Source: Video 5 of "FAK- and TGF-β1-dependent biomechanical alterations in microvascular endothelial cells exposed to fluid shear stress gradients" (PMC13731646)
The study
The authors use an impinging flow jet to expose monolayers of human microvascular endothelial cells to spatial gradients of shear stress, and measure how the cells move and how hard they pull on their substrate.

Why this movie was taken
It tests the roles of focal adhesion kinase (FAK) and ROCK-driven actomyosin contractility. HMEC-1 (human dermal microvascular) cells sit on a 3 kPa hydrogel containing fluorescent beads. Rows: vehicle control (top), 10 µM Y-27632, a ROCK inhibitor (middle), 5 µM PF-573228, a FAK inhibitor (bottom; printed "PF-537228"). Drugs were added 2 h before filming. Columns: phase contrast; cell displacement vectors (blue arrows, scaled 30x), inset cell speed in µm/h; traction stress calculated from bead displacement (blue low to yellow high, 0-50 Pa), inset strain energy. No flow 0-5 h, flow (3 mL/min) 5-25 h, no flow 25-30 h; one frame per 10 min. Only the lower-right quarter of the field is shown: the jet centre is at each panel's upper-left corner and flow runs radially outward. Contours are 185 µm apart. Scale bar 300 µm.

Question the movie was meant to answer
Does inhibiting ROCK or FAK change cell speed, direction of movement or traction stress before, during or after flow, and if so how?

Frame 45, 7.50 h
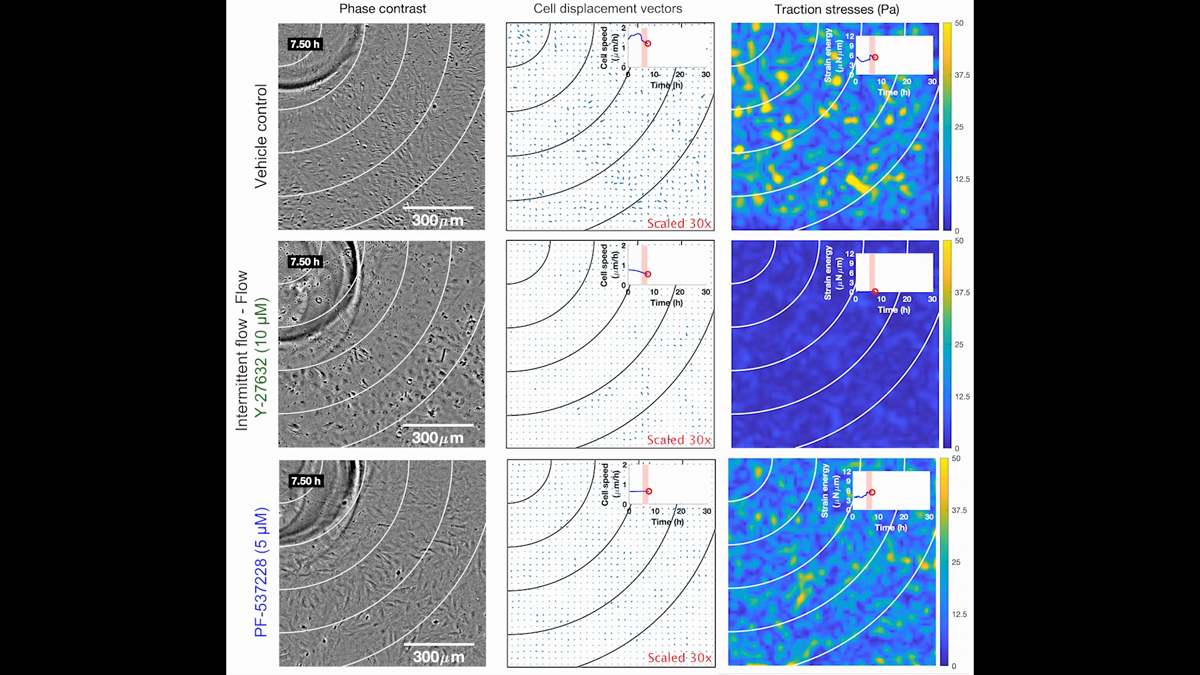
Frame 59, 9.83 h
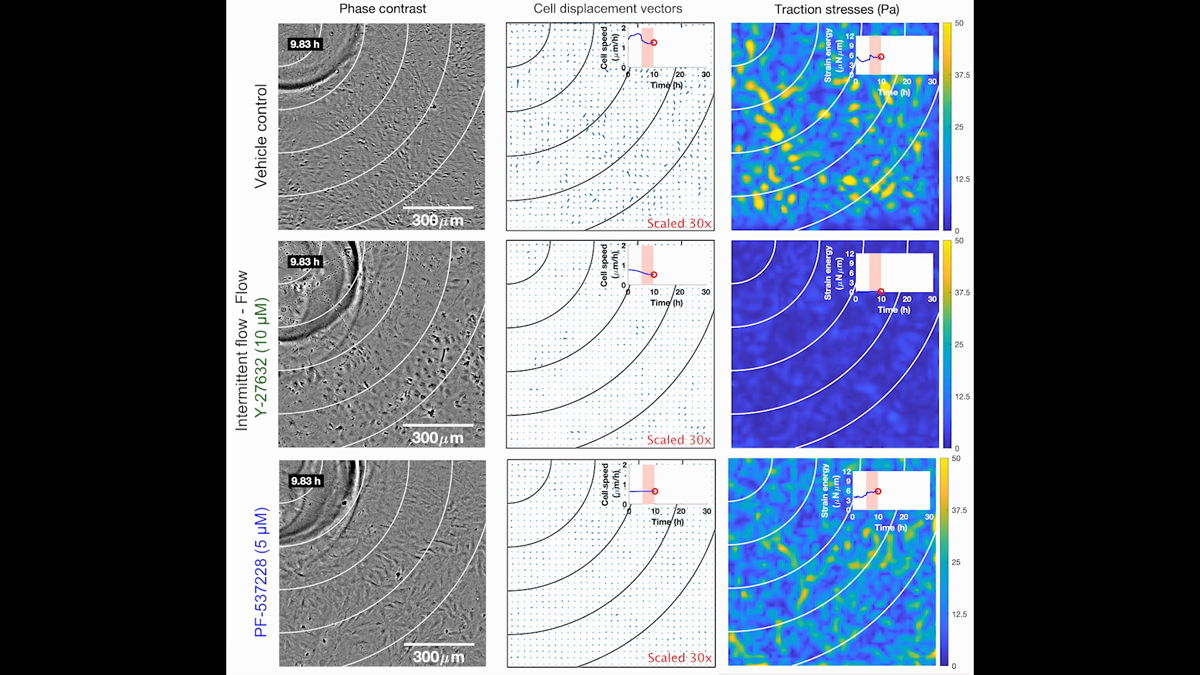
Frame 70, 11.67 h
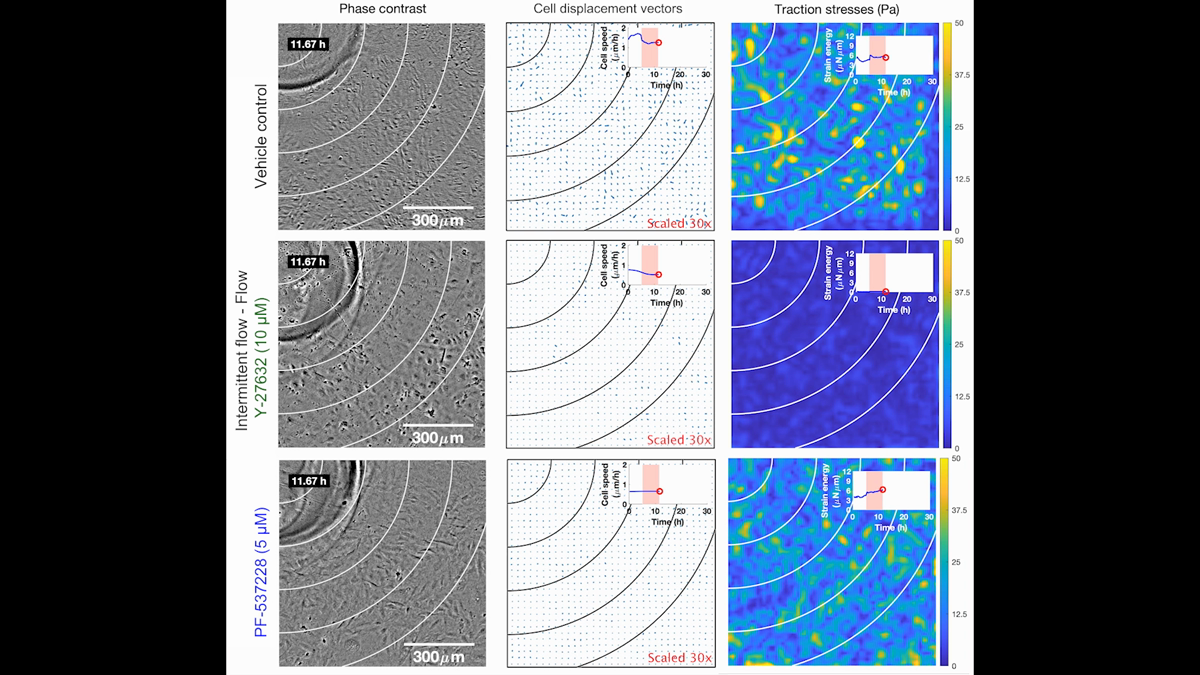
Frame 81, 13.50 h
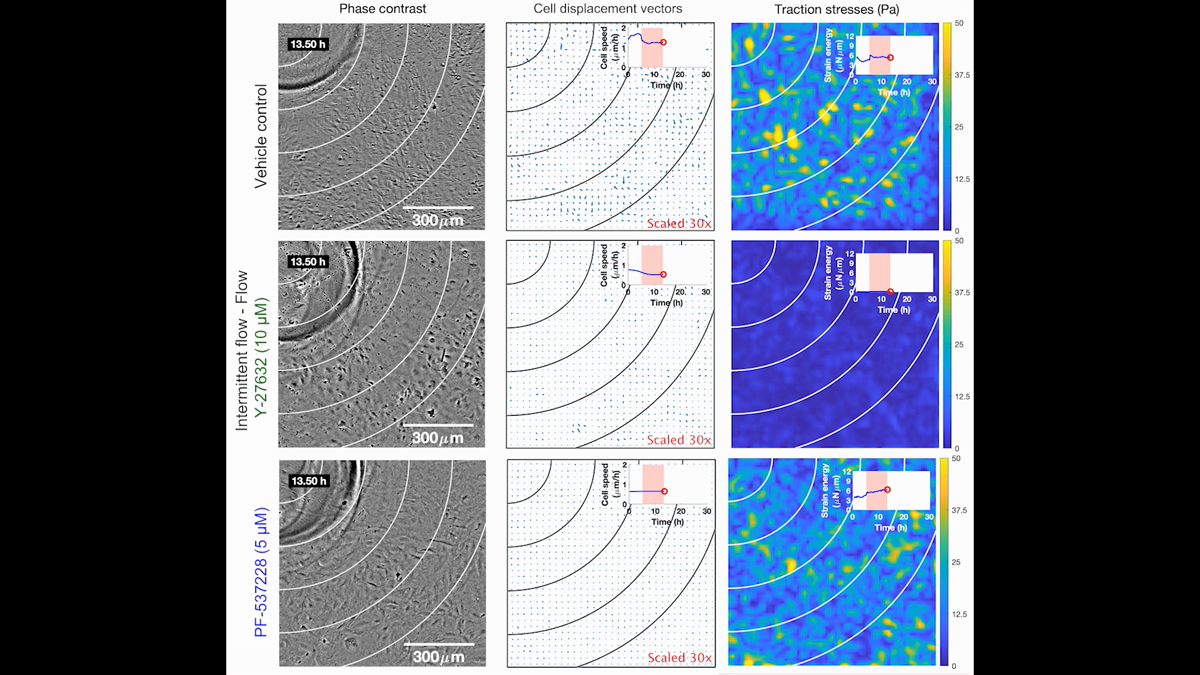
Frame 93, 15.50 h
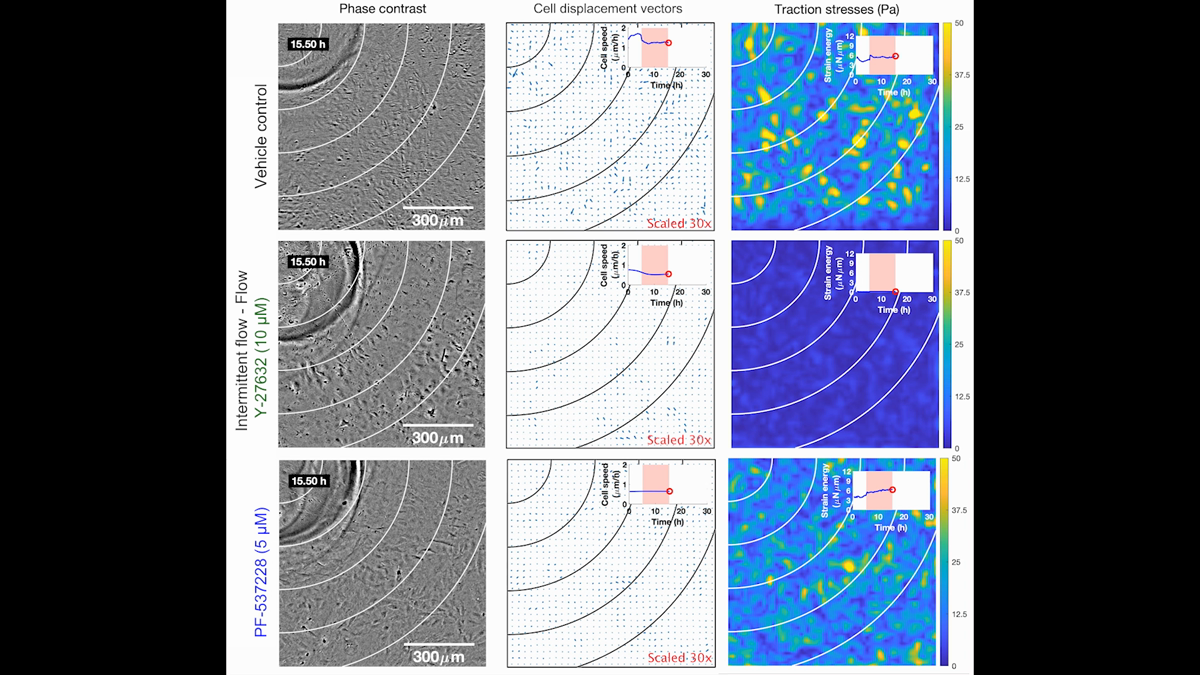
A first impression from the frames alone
Cells with almost no measurable traction still drift upstream, toward the jet. Seen: the ROCK-inhibited traction map stays near zero for the whole movie. Notes following features that travelled more than 8 µm counted 569 inward and 248 outward moves from about 7.5 h to the end of flow, against 74 and 77 before flow. Single displacement vectors look random, so the bias shows only in net paths. Known: endothelial cells can polarise and migrate against flow, and protrusion can proceed with low myosin activity. Inference: steering by shear is separable from ROCK-driven pull and may rest on Rac/Arp2/3 protrusion or polarity. Caveats: one layer, features and not nuclei were tracked, and the same tracking in another flowed layer from this study found no inward bias.

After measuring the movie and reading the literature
ROCK-inhibited cells still creep upstream, as paper reports
In the one ROCK-inhibited layer filmed, blood-vessel cells that barely pull on their substrate still creep slowly against the flow, which is real in the movie but is what the source paper already reports for five recordings.

The observation holds for the one ROCK-inhibited layer filmed. Three tests cannot be run here: a never-flowed ROCK-inhibited layer, drift registration on beads, and tracking of nuclei.

With ROCK inhibited, displayed traction averages about 1 Pa, against about 18 Pa in the control. After the first hours of flow the layer creeps toward the jet, against the flow. I fitted uniform drift and radial motion together, because in a quarter field drift can pass for radial motion; the FAK-inhibited layer before flow appears to move outward at 1.9 µm/h, and the fit removes this. With non-overlapping hours and block errors, the ROCK-inhibited layer moves inward at 0.77±0.21 µm/h; 15 of 16 hours and 41 of 57 separate sites are inward. Before flow there is no inward bias, but that value is imprecise (0.71±0.98 outward). The control layer reads 0.77±0.23 inward and the FAK-inhibited layer 0.09±0.17. Injected motion was recovered at about 80-90%, and static texture stayed registered to under 1 µm during flow.

Several results go the other way. The layer first moves outward for about 2.5 h. The creep is nearly absent at 0-30° and strongest at 60-90° even after drift removal. It is weaker in low-contrast windows. With the strictest matching the control bias vanishes, on 3% of windows.

In other movies, untreated flowed cells in Video 4 move inward (0.96±0.23), but the static partner also leans inward (0.59±0.28); Video 3 shows no bias, with 17% of windows tracked. None contains Y-27632.

What is seen is upstream motion together with low traction. That steering does not need normal ROCK-driven pull follows for this layer; that it rests on Rac or Arp2/3 is untested, and about 1 Pa of traction may still matter.

None of this is new. The paper states that ROCK-inhibited cells retained migration against flow at reduced speed, and its Discussion concludes that traction magnitude does not decide whether reverse rheotaxis occurs. Supplementary Fig. 6C shows 4 of 5 such recordings inward during flow, and Fig. 6B even shows the early outward phase. I viewed Supplementary Figs. 6 and 7; main Fig. 6 could not be opened. The nearest other papers opened are PMC5157135, flow-guided migration under ROCK inhibition, and PMC3798183, upstream polarity after blebbistatin.

One note remains: I see no attenuation relative to control, but with one layer each and unequal tracking yield this is not a finding.

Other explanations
(1) Stage drift or non-radial collective drift in a quarter field: about 6%. Drift is large elsewhere (FAK layer pre-flow raw +1.88 µm/h) and the Y motion is uneven with angle, but the bias survives the fit and static texture is registered. (2) Loose bodies: about 4%. Low-contrast windows also move inward, though less. (3) Gel or focus change under the jet: about 5%. It could explain the outward onset, but hardly inward creep that continues after flow stops. (4) The remaining traction, about 1 Pa, is enough for crawling: not excluded and compatible with the main explanation; the paper reports an acute traction rise at flow onset under Y-27632.

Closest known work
PMC13731646 (opened): the same finding, same movie, N=5; nothing is left as new. PMC5157135 (opened): HUVEC with Y-27632, fasudil or ROCK siRNA keep or improve flow-axis migration; differs in cells, direction (along inlet flow) and no traction reported in the passages read. PMC3798183 (opened): brief blebbistatin promotes HUVEC polarity against flow; polarity, not monolayer migration.

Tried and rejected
Phase-correlation drift failed on a library argument; replaced by the joint fit and texture registration. For C and across flow on/off in P the texture shifts by several µm with low correlation, so pre/post comparisons there are weak. Raw radial means rejected: uniform drift contaminates them. Video 3 is too poorly tracked to be a true negative. The first reader's exact 569/248 and 74/77 counts were not reproduced with the same tracker. Near-identical consecutive frames were not found.

